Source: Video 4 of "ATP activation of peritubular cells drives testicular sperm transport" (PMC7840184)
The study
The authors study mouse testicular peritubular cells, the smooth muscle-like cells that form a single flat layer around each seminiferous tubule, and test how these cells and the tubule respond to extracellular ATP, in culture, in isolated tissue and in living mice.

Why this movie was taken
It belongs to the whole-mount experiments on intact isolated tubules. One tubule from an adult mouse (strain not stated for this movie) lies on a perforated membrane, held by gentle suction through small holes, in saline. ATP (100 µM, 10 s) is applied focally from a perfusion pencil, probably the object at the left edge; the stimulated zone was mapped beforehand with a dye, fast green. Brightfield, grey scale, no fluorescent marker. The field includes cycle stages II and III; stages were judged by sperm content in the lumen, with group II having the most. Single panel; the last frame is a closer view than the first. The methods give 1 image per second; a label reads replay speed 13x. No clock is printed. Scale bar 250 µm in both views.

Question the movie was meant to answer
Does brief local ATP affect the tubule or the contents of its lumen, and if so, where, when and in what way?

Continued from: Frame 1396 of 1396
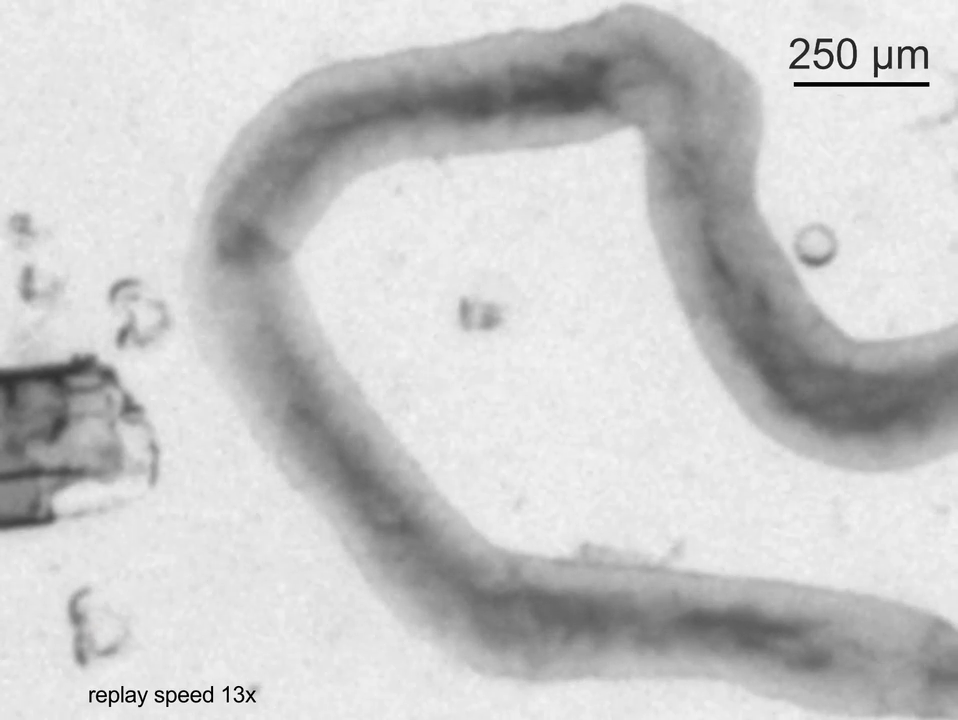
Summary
Peritubular cells form a single contractile layer around the seminiferous epithelium, and their squeezing could move sperm that cannot yet swim effectively. Through the annotated frames (1 to 1021) the tubule is a held image and shows nothing about its activity. In live playback before ATP (about frames 1108 to 1194) the wall keeps its width and the sperm-rich core stays in place. About a third of the way through the labelled pulse, near frame 1207, the exposed limb begins to narrow. It loses about 20 µm (9%) by frames 1240 to 1275, just after the pulse, almost all by inward movement of the wall facing the pencil. The core pales below the loop's apex, and sperm patches shift 15-25 µm along the lower limb while the neighbouring epithelium moves much less. The wall then relaxes slowly and most of the contents slide back. At frame 1396 about half the narrowing remains, and only the more distant patches are still 7-9 µm ahead. This fits a transient contraction, probably through P2 receptors and calcium. In another tubule of the study (Video 5), the same ATP pulse raises peritubular calcium inside the stimulated zone.

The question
Yes: brief local ATP is followed by contraction of the exposed wall and by movement of the luminal contents. Contraction is confined to the exposed limb, starts during the pulse, outlasts it and reverses slowly. Contents move toward and past the lower bend, to about 0.8 mm beyond the zone, agreeing with the authors' arrow. The upper loop and apical mass stay within a few micrometres, although the upstream end of the exposed core slips back toward the apex, so flow is biased rather than strictly one-way. Net transport after one pulse is small, because most of the displacement recoils. Group III lies mostly outside the close view, so stage dependence is untested. Without a saline-only pulse, a contraction triggered mechanically by the perfusion jet remains possible, but passive pressing by the jet is unlikely because narrowing peaks after the pulse.

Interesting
1. The compact apical mass and the isolated clump stay in place while sperm between them move 15-25 µm. Kinks may trap sperm or resist flow, or these cells may be anchored spermatids. Resistance at the apical mass could also bias flow down the lower limb. Confidence is high for the positions, low for the cause. Straightening the tubule, or sectioning it there, would test this.

2. Narrowing peaks after the pulse and only half recovers by the end. Slow calcium removal, lingering ATP or slow elastic refilling of the limb could explain this. Confidence is high for the time course, low for the cause. Calcium imaging of peritubular cells with wall tracking, with and without an ATP-degrading enzyme, would separate them.

3. Sperm beyond the lower bend, outside the mapped ATP zone, move later and recoil less than those inside it, and the lower limb widens slightly. Displaced fluid explains this better than contraction spreading along the wall, which should narrow it; drifting ATP should also narrow it. Confidence is moderate. Luminal beads with calcium imaging would distinguish fluid push from wall signalling, and dye in the ATP pulse would reveal drift.

